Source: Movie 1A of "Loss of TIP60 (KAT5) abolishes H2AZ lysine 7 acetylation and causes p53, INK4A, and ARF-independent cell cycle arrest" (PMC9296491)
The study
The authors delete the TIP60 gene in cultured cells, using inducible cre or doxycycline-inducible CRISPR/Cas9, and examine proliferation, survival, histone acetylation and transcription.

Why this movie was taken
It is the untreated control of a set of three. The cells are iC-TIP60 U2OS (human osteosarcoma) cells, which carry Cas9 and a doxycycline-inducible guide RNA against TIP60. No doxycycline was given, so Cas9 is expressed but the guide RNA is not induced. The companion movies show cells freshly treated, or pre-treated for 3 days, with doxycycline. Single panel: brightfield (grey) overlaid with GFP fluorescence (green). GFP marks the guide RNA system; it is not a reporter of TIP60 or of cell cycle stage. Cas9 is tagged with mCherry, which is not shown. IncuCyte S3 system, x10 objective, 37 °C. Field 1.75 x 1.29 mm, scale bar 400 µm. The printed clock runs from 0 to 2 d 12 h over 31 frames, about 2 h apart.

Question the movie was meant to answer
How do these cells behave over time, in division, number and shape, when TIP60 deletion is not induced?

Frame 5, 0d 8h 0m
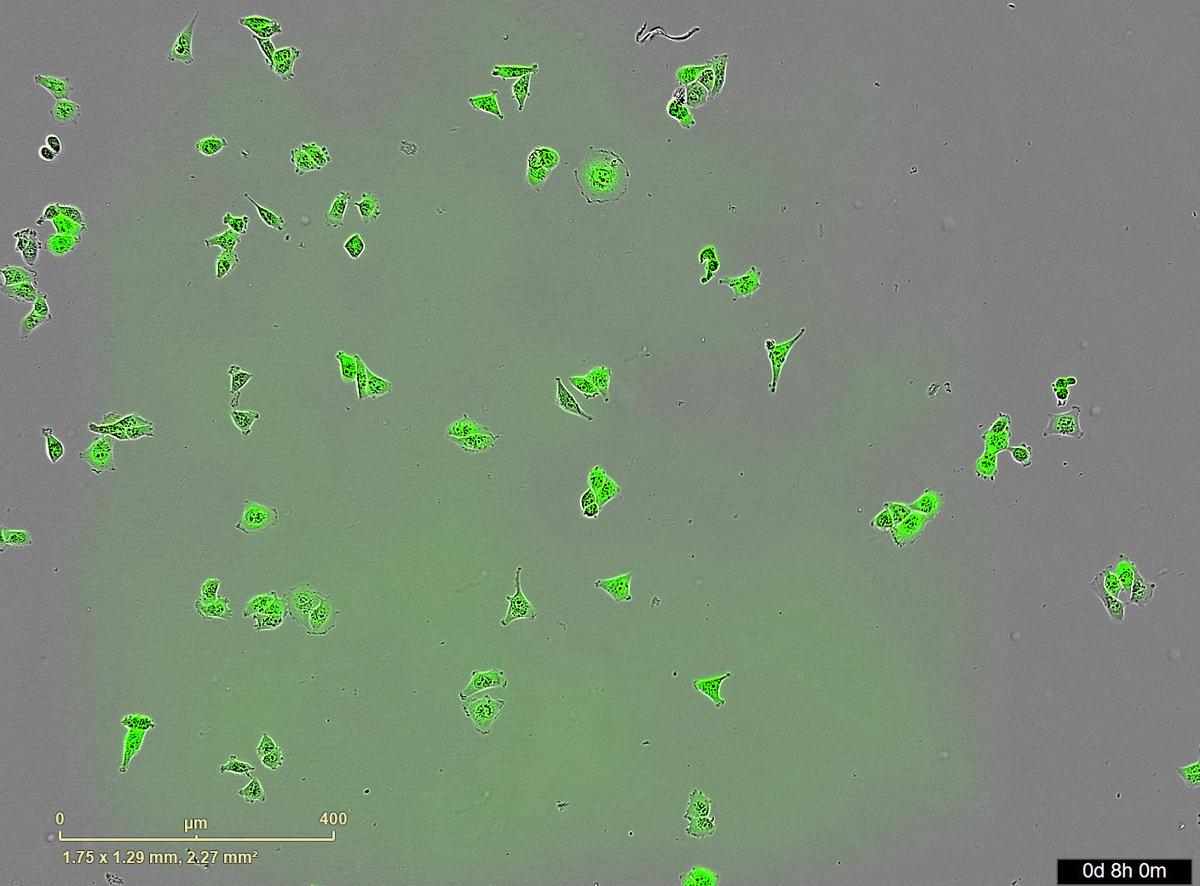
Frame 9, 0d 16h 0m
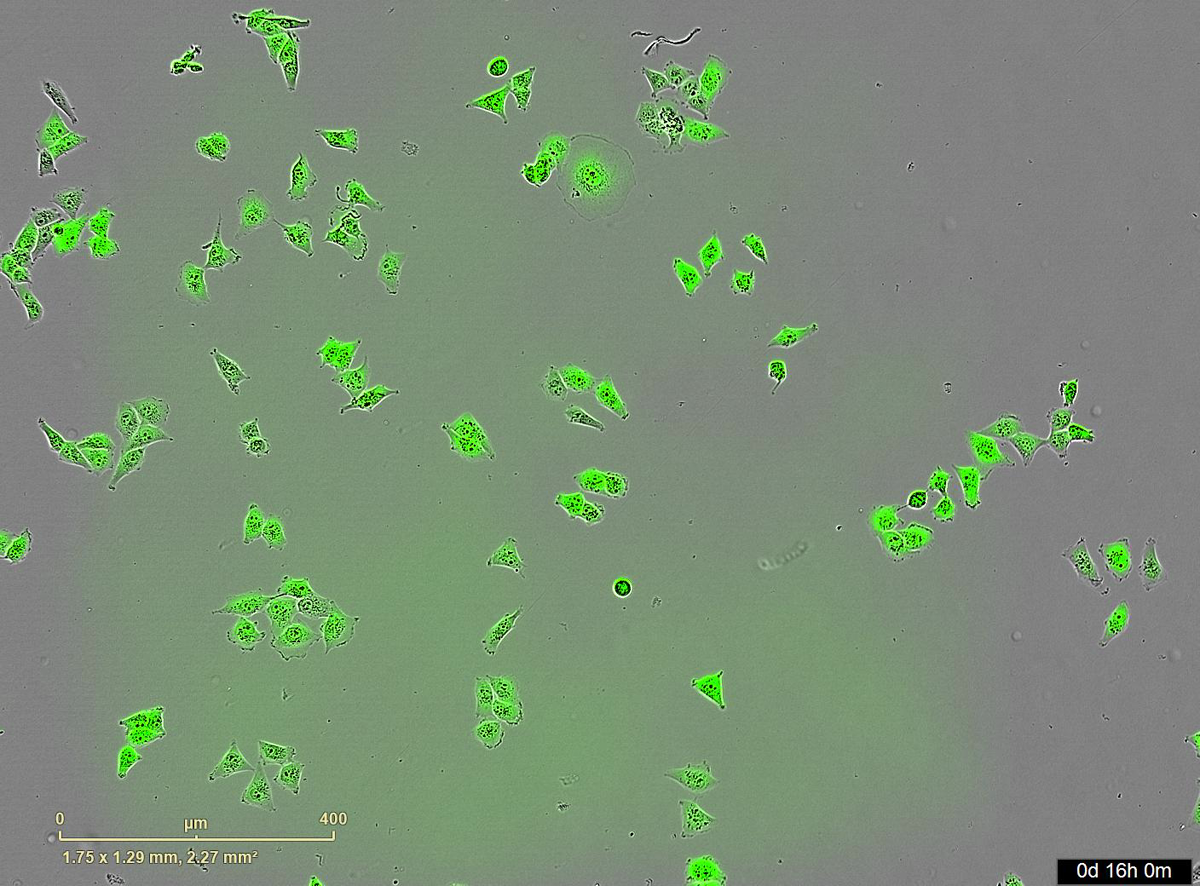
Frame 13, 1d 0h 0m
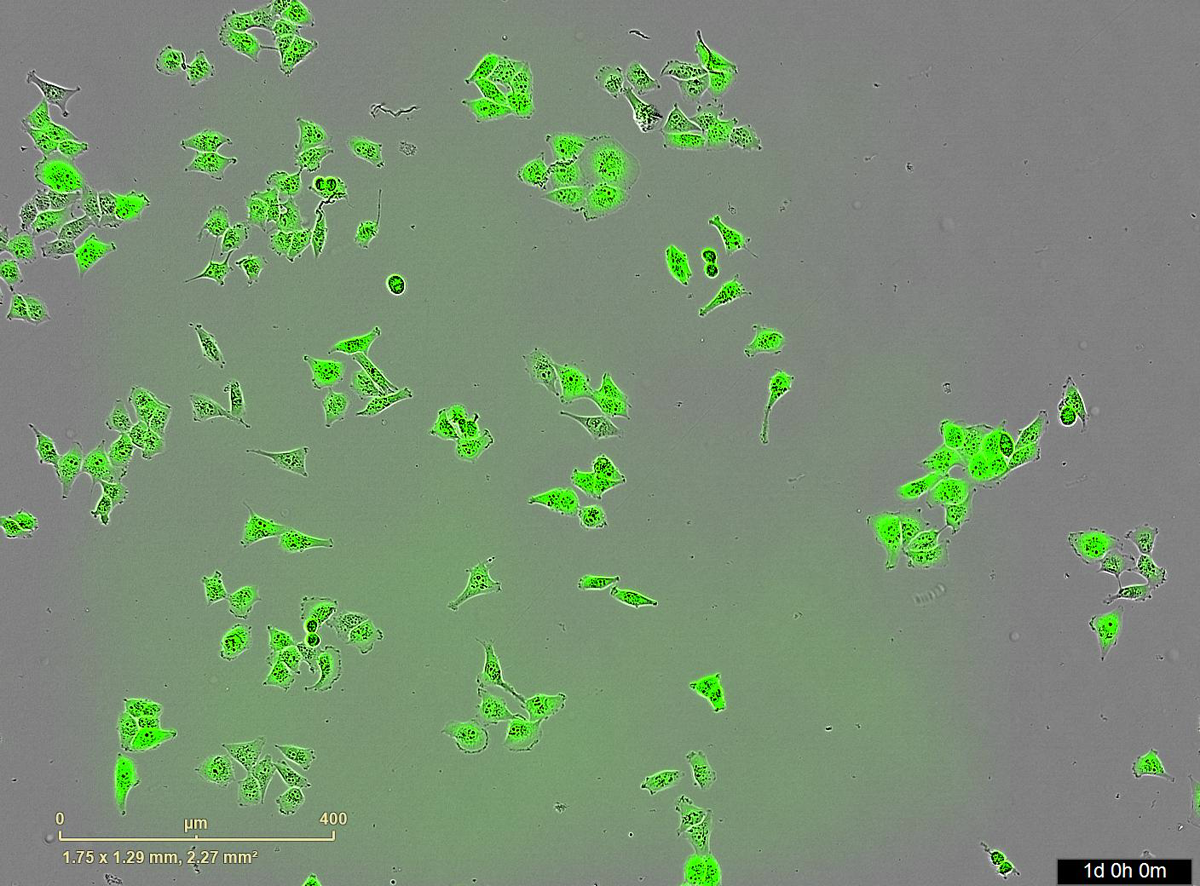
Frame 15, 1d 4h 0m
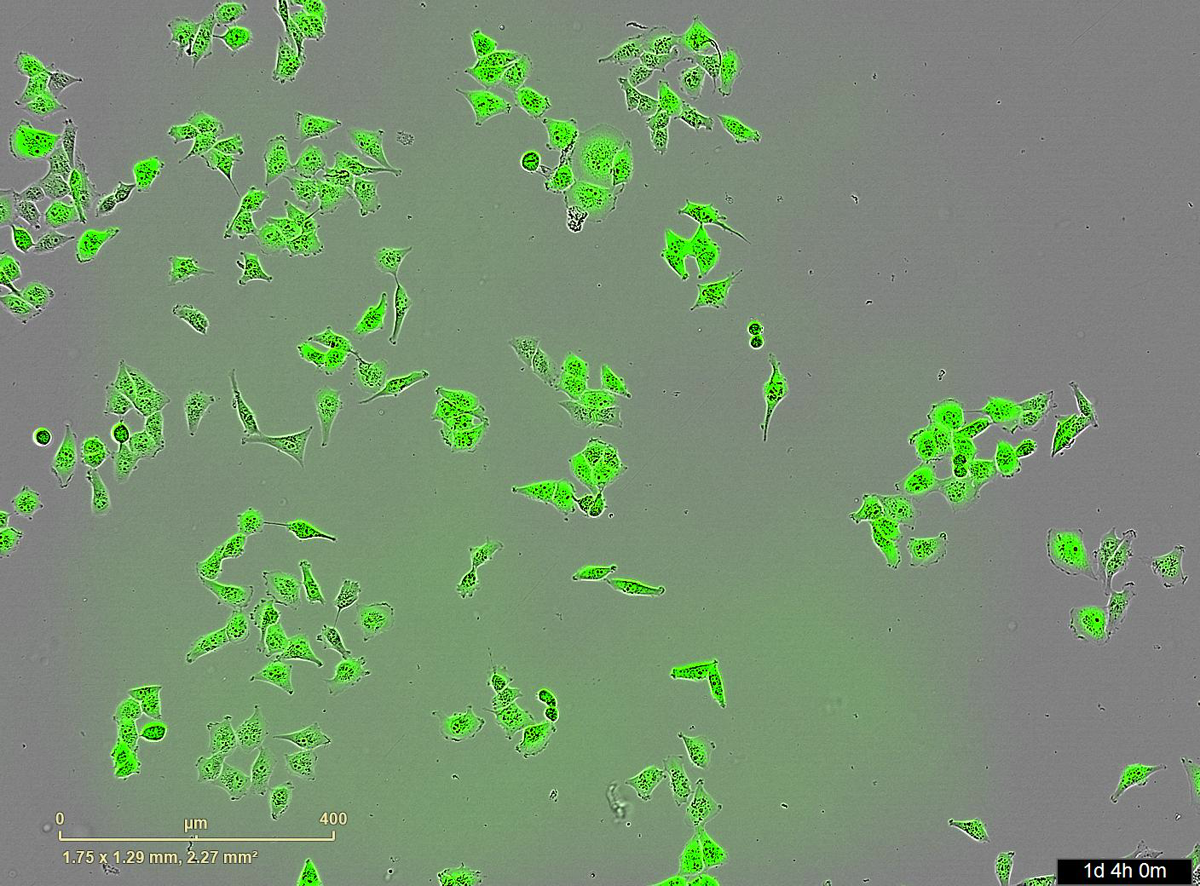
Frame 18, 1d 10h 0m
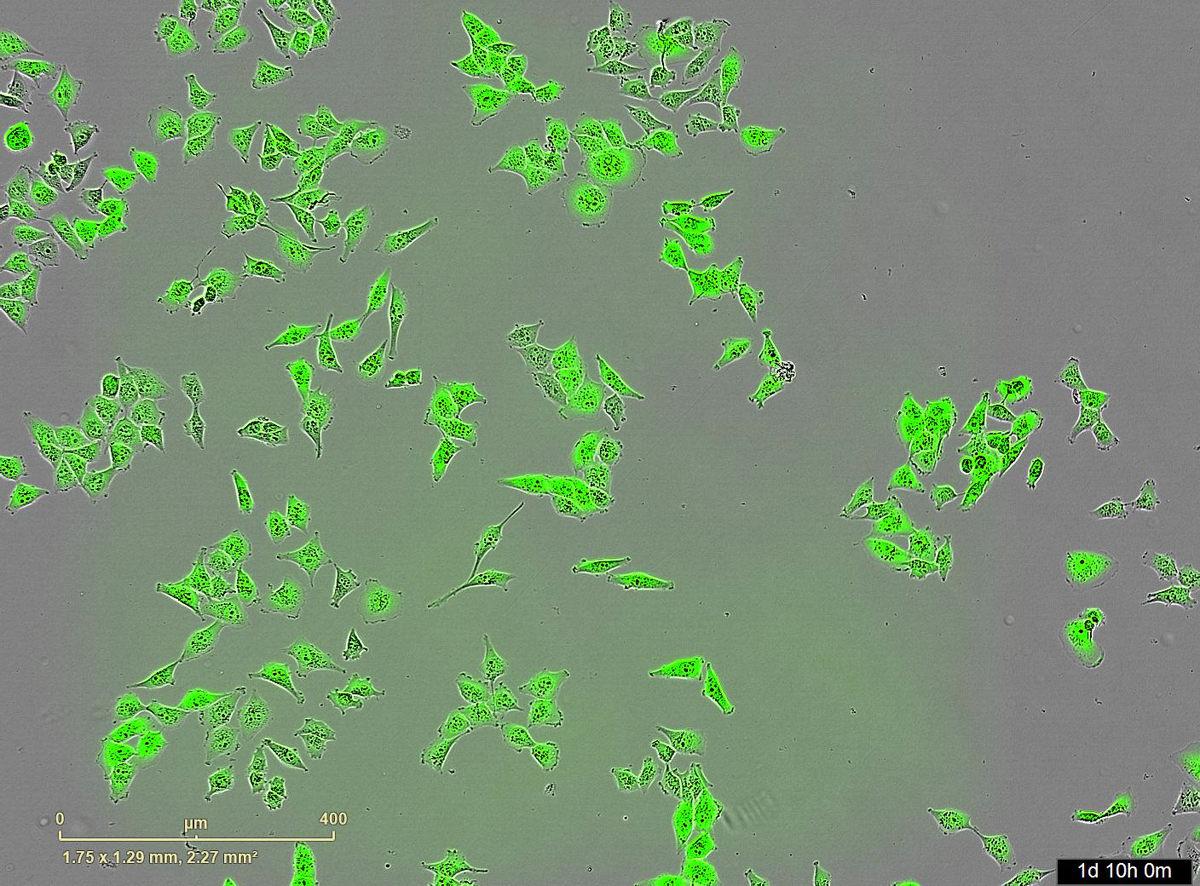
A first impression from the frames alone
Two sisters apparently leave the cell cycle together while neighbours keep dividing. Seen: a round doublet at about 6 h yields two bright cells. They flatten, broaden and are not seen to divide, one to about 50 h and the other to 60 h, while neighbours complete cycles of roughly 14-20 h. Established: in other cells, stress or DNA damage in a mother can raise p53-p21 signalling in both daughters and arrest them together. Inference: a shared fate from birth suggests a cause inherited from the mother. It could be spontaneous damage, a mitotic error, or uninduced guide expression cutting TIP60 in a cell that already has Cas9. One pair cannot separate these.

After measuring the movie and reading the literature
Two sister cells both stop dividing, untreated
In one untreated culture, one pair of sister cells grew large and was not seen to divide for about two days while smaller cells beside them kept dividing, but one pair cannot show why, or that sisters share this fate more than chance would give.

What is untested comes first. No marker of DNA, p21, damage or TIP60 was imaged, and only one concordant pair was found, so exit from the cycle, correlation between sisters, and cause cannot be established from this movie.

What is seen is solid. A bright cell near the right edge divides between 4 and 6 h, giving two bright cells beside a dim pair. Mother and dim neighbours lie at opposite ends of the GFP range (98th against 3rd-13th percentile), so the two are sisters. Neither divides while it can be followed: the lower to 60 h, the upper to 52 h, after which it meets other bright cells and its fate is uncertain. The lower sister's bright core grows almost fourfold, the upper's about twofold before levelling. Dim cells beside them show two clear rounds of division and a probable third, about 16 h apart.

Several measurements temper a tidy story of one shared fate. The sisters differ in brightness early, and later in growth and GFP. Of four other large bright cells examined, none gave a second concordant pair; one appears to come from a discordant pair, and one, flatter still, apparently divides. Two could not be tested.

Two inherited causes compete. Spontaneous twin arrest is known: in unperturbed human cells both sisters arrested in 10 of 64 mitoses, beyond chance, tied to p21 carried through mitosis. Alternatively the guide may have acted without doxycycline. The paper's Fig S2A plots a few percent of indels at day 0 for guide 2 in U2OS and about none for guide 1; I did not find which guide the movie uses. The sisters resemble dox-treated cells, one pair in Movie 1B runs the same course, and the paper reports a final division before arrest after deletion. That likeness is not specific, and about 1% of untreated cells already stain for beta-gal (Fig S3B).

I lean to spontaneous inherited arrest (45%) over leak (30%), with coincidence (15%) and mitotic error (10%) behind. The text read does not mention this pair, though the paper plots background rates that make it unsurprising. It is one further example of a known behaviour and a mild caution that an uninduced control may hold look-alikes of the deleted cells. Sequencing the target site and staining p21 in located sister pairs, beside a non-targeting guide, would decide it.

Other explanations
1) Uninduced guide cutting TIP60 in the mother or an ancestor, about 30%. For: resemblance to dox-treated cells (bright, large, flat, few prominent nucleoli); 1 pair in 1B has the same course; Fig S2A plots about 2-4% indels (by eye) without dox for U2OS guide 2; 'final division, then arrest' is the deletion phenotype. Against: U2OS guide 1 reads about 0% at day 0 and I did not find which guide the movie uses; loss of function of all copies is needed; the look is not specific; bright GFP alone is not enough, since the bright right-hand colony proliferates.
2) Mitotic error or polyploidy passed to both, about 10%. For: size, and unequal-looking doublet halves at frame 4 (a hint only). Against: no abnormal figure seen; DNA not imaged.
3) Coincidence: two independent arrests or very long cycles in the two daughters, about 15%. For: 1 pair picked after the fact; other large bright cells exist in 1A; a larger, flatter bright cell at (600,170) appears to divide between frames 11 and 13, so flat and bright does not mean permanent exit. Against: large bright cells are few among the hundreds present late.

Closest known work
PMC5364389 (opened), nearest: in unperturbed human cells both sisters arrest in 10/64 mitoses, one in 9/64; sister p21 levels correlate (R 0.81). Same: both daughters stop without treatment while others cycle. Differs: non-transformed cells, p21 reporter, G1 over 10 h. Left as new: only a single, longer, marker-free example in U2OS carrying Cas9 and a guide. 
PMC6433297 (opened): spontaneous, long-lived but reversible slow-cycling state from stress responses; no sister comparison in the passages read. 
PMC4988984 (opened): dox-independent editing from a leaky inducible Cas9; a different system from this guide vector. 
PMC10359942 (not opened, abstract only): mother's glucose history sets daughters' quiescence. 
PMC9296491 (source, opened): final division then arrest after TIP60 loss.

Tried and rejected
Other large bright cells in 1A, looked at as a test of concordance: (130,721) traces back tentatively to a division around frame 15 whose other daughter seems to divide again, so discordant if right; (62,78) is large late but its sister was lost in the crowd; (1195,775) is cut by the field edge; (600,170) is large and flat yet apparently divides. So 0 of 4 gives a second concordant pair, 1 tentatively speaks against, 2 are untestable, 1 is a dividing look-alike. GFP brightness as a sufficient cause: rejected, the bright right-hand colony divides. Flat shape as proof of arrest: rejected. Absolute GFP rise: not interpreted, display saturation. Population rate of sister concordance: not measured.

